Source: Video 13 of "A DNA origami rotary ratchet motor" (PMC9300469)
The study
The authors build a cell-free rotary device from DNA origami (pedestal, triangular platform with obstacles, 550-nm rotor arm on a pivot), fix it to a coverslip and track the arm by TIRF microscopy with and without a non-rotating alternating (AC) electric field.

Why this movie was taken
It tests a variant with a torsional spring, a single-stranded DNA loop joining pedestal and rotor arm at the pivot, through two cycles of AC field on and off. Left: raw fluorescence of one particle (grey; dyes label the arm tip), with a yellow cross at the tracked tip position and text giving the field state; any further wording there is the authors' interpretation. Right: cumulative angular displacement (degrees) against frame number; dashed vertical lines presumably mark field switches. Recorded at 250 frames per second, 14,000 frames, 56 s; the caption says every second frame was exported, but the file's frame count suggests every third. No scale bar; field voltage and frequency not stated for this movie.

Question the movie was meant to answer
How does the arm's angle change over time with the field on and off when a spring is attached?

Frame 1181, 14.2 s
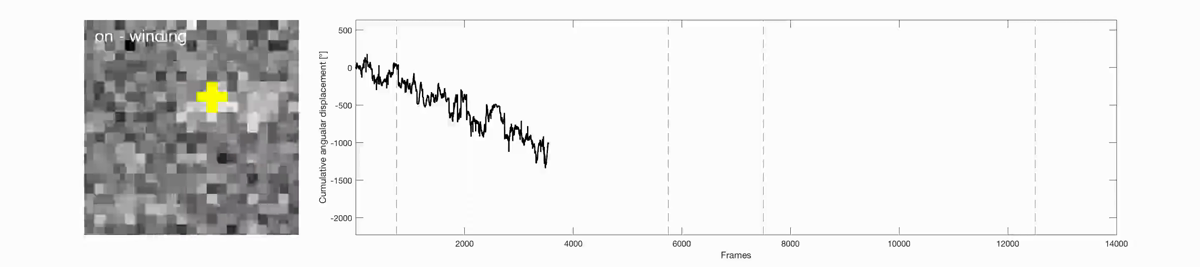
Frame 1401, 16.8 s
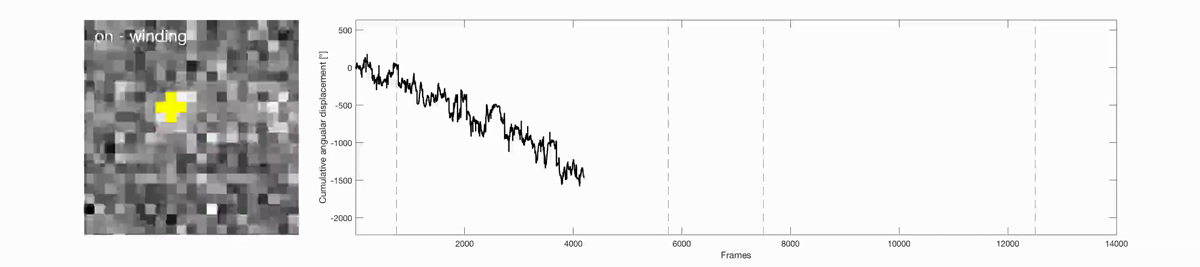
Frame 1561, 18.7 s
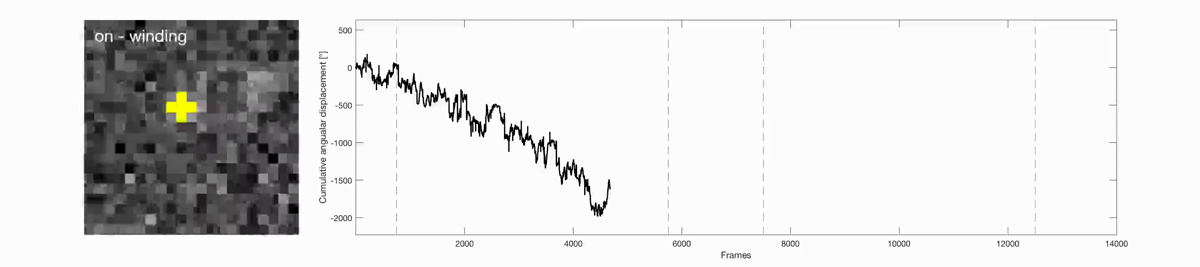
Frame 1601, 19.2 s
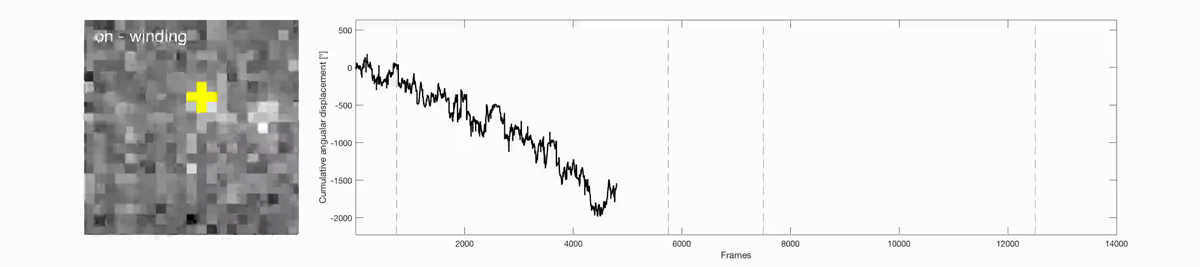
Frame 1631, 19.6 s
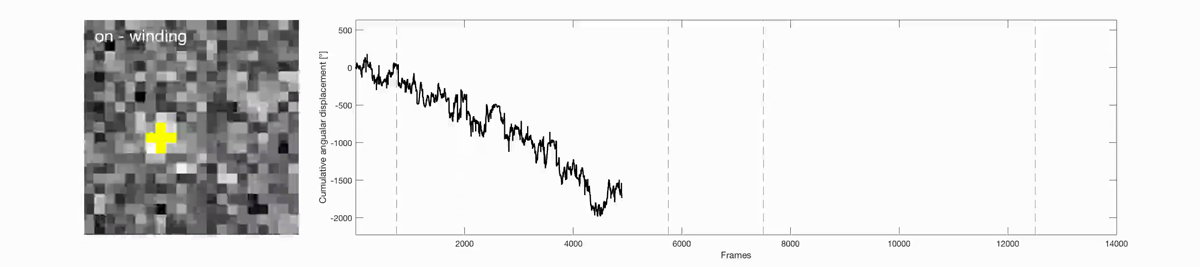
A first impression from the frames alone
The arm lingers at nearly the same winding level, about 2.5 to 3 turns in, on both winds and both unwinds. The plotted angle hovers near −900° to −1000° late in the first drive (about 11 to 14.8 s) and between −1100° and −870° during the first release (23.8 to 26.4 s). It creeps between about −700° and −1000° in the second drive (39.5 to 44.6 s) and stays near −1200° to −900° for most of the second release (50 to 54 s). Both releases then leave this level in a burst, to about −200° and −400°, roughly 4 s after switch-off. A smooth entropic spring has no preferred intermediate turn number, and platform wells repeat every turn, so neither alone explains a dwell at one turn count. One guess is a conformational step in the single-stranded loop, such as wrapping round the pivot, coiling on itself or catching on the pedestal, which must be made or undone there. Turn-counting errors or chance dwells picked out by eye remain strong rivals.

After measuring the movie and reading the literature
Shared winding level of DNA spring not established
The plotted arm angle pauses near minus 1,000 degrees in both field-off strokes of this one motor, but not specially in its two field-on strokes or in the one other spring movie, and the plotted angle drifts out of step with the tracked arm tip, so a preferred number of turns is not shown.

A DNA rotor arm is wound against a single-stranded DNA loop by an alternating field and unwinds when the field stops. The first reader saw the plotted angle pause near -900 to -1000 degrees in both winds and both unwinds and suggested a conformational step in the loop.

Three tests are needed. First, all four strokes should favour the level. They do not: it leads in 2 of 2 releases (31% and 39% of the time in the band, both peaking at -1025 degrees) and 0 of 2 drives, which linger longer at -1675 and -250. Both releases then leave in a burst about 3.5 to 4 s after switch-off. Reordering blocks of the motor's own movements and leaving the level free gives P = 0.06 to 0.16 for four strokes, 0.54 for drives and 0.036, uncorrected, for releases. The test finds a four-fold slowing in 18 of 20 simulated motors but a two-fold slowing in only 2 of 20; it is conservative, with smooth motors at a median P of 0.90. A strong shared level is therefore unlikely, a mild one is not excluded.

Second, it should repeat. In the only other spring movie it does not (0 of 1; P = 0.73).

Third, equal plotted angles must mean equal turns. The tracking cross sits on a real spot, so its direction should match the plotted angle modulo one turn. Over 4500-frame windows agreement is 0.18 here and 0.20 in Video 12, against 0.58 and 0.60 for a simulated arm kept in step. Missing whole turns would not lower it, so smaller errors must add up. Spring-free Videos 1 and 2 come nearer their expected values (0.38 of 0.42; 0.32 of 0.46), but spring-free Video 7 does not (0.22 of 0.52). The spring movies also keep some agreement (2 of 5 and 5 of 5 windows above chance). The drift is thus partial, not unique to the spring, and its cause is untested. Reading a turn number off these traces is unsafe, which weakens the claim without refuting it.

The paper prints this trace in Fig. 4g without mentioning plateaus; Extended Data Fig. 11 and Supplementary Fig. 4 show only assembly and design. Pauses in DNA rotors are known from docking sites and wells (PMC4788491; PMC11066961).

I conclude that ordinary pauses on an imprecise angle scale are the best account (about 70%), with energy wells next (about 15%). A loop step during unwinding rests on two releases of one particle (about 6%).

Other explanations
1. Loop conformational step at a set turn number (about 6%). For: two similar pause-then-burst releases, P = 0.036 uncorrected; test conservative. Against: no preference in 2 of 2 drives; 0 of 1 other movies; turn number unreliable. Mechanism untested.
2. Platform wells or obstacles, with the level coincidental (about 15%). For: wells are the paper's mechanism, and second-scale dwells are known in DNA rotors (PMC4788491). Against: none decisive; the plotted angle modulo 360 shows no structure (0.02 to 0.04), but with drifting phase that is uninformative.
3. Relaxation locked to time after switch-off rather than to angle (about 5%). For: bursts at about 3.5 to 4.3 s in both. Against: n = 2, not separable from level.
4. Tracker captured by the bright neighbour (about 4%). Against: cross covers a full ring and visits many positions in the release-1 plateau.

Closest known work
PMC9300469 (source, opened): same trace; winding and unwinding reported, no intermediate level.
Nearest other paper opened: PMC11066961: DNA rotor in a non-rotating alternating field with two wells; notes that in an earlier design two joint strands wound round each other until the arm stalled. Same: ssDNA winding and wells. Differs: end stall, no preferred intermediate level.
PMC4788491 (opened): DNA rotary apparatus with second-scale dwells at docking sites; no spring.
Vogt et al., Nat. Phys. 2023, molecular torsion springs: known only from the reference list of PMC11066961; not found by search, not opened, probably the closest spring study.
Left as new: nothing established. Searches 24 to 26 and 28 to 30 returned no report of a preferred turn number in a wound ssDNA loop.

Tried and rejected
Other signs, lags, strides and gains for pairing cross and plot: best lag 0, stride 3, sign +1. Gains near 0.56 to 0.60 raise R to 0.28 to 0.30 in the two drives; scanned wrong-sign maxima reach 0.22, so I do not claim the plot overstates turns. Viterbi-corrected trace: too noisy to use. My first wording, 'loses step within about a second, unlike spring-free motors', was too strong: the matched-window test shows partial phase memory in the spring movies and drift in one spring-free movie. The first power check (2 of 3 sticky runs found) is replaced by a check. A check gave no usable slow-period control for Video 1 (no plot tip at the axis edge).

